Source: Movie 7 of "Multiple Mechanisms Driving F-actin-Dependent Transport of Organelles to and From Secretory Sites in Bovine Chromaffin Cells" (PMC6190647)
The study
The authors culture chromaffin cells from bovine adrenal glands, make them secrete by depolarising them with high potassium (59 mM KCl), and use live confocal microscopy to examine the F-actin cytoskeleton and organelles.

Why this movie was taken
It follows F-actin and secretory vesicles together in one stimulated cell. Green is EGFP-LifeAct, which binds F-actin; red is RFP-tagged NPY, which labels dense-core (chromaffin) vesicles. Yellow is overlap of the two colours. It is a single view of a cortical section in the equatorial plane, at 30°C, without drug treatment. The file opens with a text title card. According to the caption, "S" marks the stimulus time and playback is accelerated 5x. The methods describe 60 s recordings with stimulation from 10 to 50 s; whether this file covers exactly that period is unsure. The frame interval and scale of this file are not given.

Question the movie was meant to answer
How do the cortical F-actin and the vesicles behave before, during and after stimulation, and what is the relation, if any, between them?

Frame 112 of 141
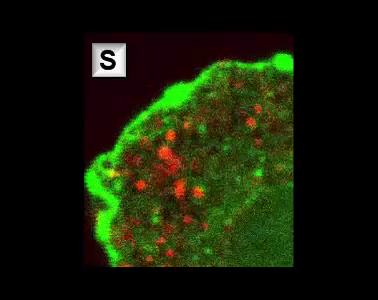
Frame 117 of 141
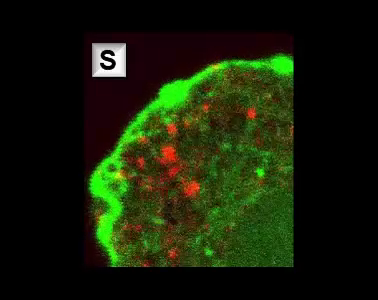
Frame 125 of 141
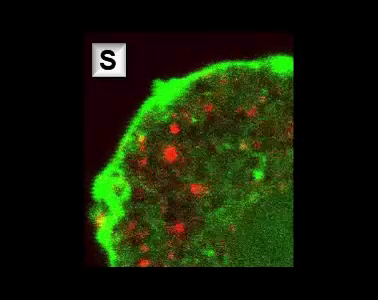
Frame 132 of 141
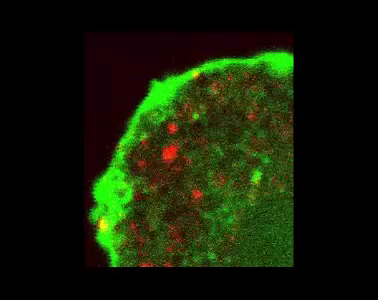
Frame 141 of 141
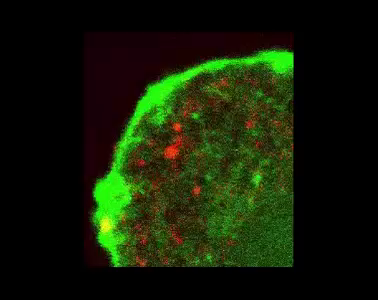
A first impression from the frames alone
An NPY spot lies outside the main F-actin rim in a lobe that is later filled by LifeAct. Seen: the rim below the knob is concave until about 117. By 121-125 a hazy LifeAct lobe occupies the outer side of that notch with an NPY spot in it, and LifeAct fills the lobe by 129-141. Inference: this sequence resembles a small bleb, in which membrane bulges beyond the old cortex and is then lined by new actin. If so, a vesicle may have ended up past the dense cortex without evident release, which would separate passing the actin barrier from fusing. A neighbouring fold tilting into the section could look the same.

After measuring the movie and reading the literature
Actin rim retracts, leaving a dim lobe
At one place on one stimulated adrenal cell, the bright actin rim pulled inward while the faint outer edge stayed put, leaving a dim pocket that later filled with actin; a vesicle marker sat at its lip, but the movie cannot show that it crossed the actin barrier.

Three tests that the original claim needs are missing: a membrane marker, a z-series and a fusion assay. The one test that could be run on the vesicle, its position relative to dense actin, came out against the claim.

What is seen is one event at one site in one cell. During high-potassium stimulation the dense rim below the knob moves inward about 14 pixels over about 18 frames, while the faint outer limit of green signal stays within about 2 pixels of its old line until frame 133. The lobe is thus left behind from about frame 97; it does not arrive at 121. Its green matches cytosol, and LifeAct later fills it with a bright outer arc. The large gap appears on 1 of about 22 usable rays around the cell.

Several measurements weigh against a simple reading. Red in the lobe is only about half-way from outside to cytosol, although another cytosol region gave a closer match. A smooth control stretch of rim also widened, from 5 to 9 pixels, at frame 112. The static edge lies about 5 pixels from the panel border.

The NPY spot is on the outer flank of the rim, at the lobe's lower lip. It is on or inside the dense contour in 14 of 16 sampled frames and 1 pixel outside in 2; registration could not be verified at that precision. It brightens from 101 to 237, as a vesicle moving into focus would. An earlier cortical spot faded nearby, but continuity is unproven.

The cause is untested. Cortex withdrawing from a stationary membrane (42%) and a shallow dimple or fold crossing the section (40%) are practically equal. The full sequence repeats in 0 of 5 other movies, of which only two carry NPY. Movie 2 has dim lobes by eye, but they look like new outgrowths; Movie 6 could not be measured.

The paper reports retractions and sub-plasmalemmal spaces, distinguishes its changes from blebbing, and draws membrane following actin. Its Figure 6B has unmeasured red speckle in a vacated zone. Figures 1, 2, 4, 7 and 8 were not opened. Cortex detachment with an old scar and a new cortex is known from Dictyostelium blebs.

What remains new is small: at this site the faint cell edge does not follow the retracting LifeAct rim. Membrane dye with z-stacks during KCl would decide it; if membrane follows the bright rim, this reading fails.

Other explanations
1. Dimple or fold of limited depth tilting through the section (40%). For: half-way red suggests a part-filled optical section; the spot doubles in brightness as if moving into focus; the neighbouring knob is complex. Against: the faint edge keeps the old outline to about 2 px. The movie cannot separate this from the leading explanation.
2. Folds or ruffles closing over an extracellular cleft with haze inside (13%). For: arc with dim centre at 123-133. Against: plateau about 10 px wide, where ordinary edges are 4-6 px.
3. Classical outward bleb: small version only. For: 4-5 px outward shift on the spot's rows. Against: no outward movement at the lobe centre. Included in the leading explanation.
4. Image artefact alone (about 5% for the lobe). For the spot's 0-1 px offset it cannot be excluded, because the channel-registration check failed.
For the spot: vesicle in, on or docked at the outer cortex 50%; moved into focus from another plane 40%; fused with retained cargo 10%. All inferred.

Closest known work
Nearest: PMC6190647 (source, opened): same cells, retractions and sub-plasmalemmal spaces. Left as new: one site where a faint outer edge does not follow the retracting rim.
PMC5532237 (opened, passages): membrane detaches from cortex, preferentially at concave sites, leaving an actin scar while a new cortex forms; differs in being Dictyostelium, with fast outward membrane movement (<0.1 s) rather than a rim retreating over about 18 s.
PMC3800816 (opened, passages): review of cortical actin as barrier and gateway; no detached-cortex case in those passages.
PMC4632591, PMC7817837 (abstract openings only): cortex re-forms in blebs; no secretory vesicles mentioned.
PMC10641669 (abstract opening only): in beta cells stimuli barely change the cortical layer and actin perturbation enhances secretion.

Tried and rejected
Lobe first appearing at 121: rejected, gap opens from about 97. Spot clearly outside the actin: not supported, 14 of 16 sampled frames on or inside the contour. Lobe as ordinary edge blur: unlikely, although one control stretch widened to 9 px. Repeated frames and in-plane drift as cause of the opening: rejected. Hole-based channel registration: failed, minima on window borders. Ray measure on Movie 6: failed, rim below threshold, so no evidence of absence. Movie 2 as a true repeat: not established.

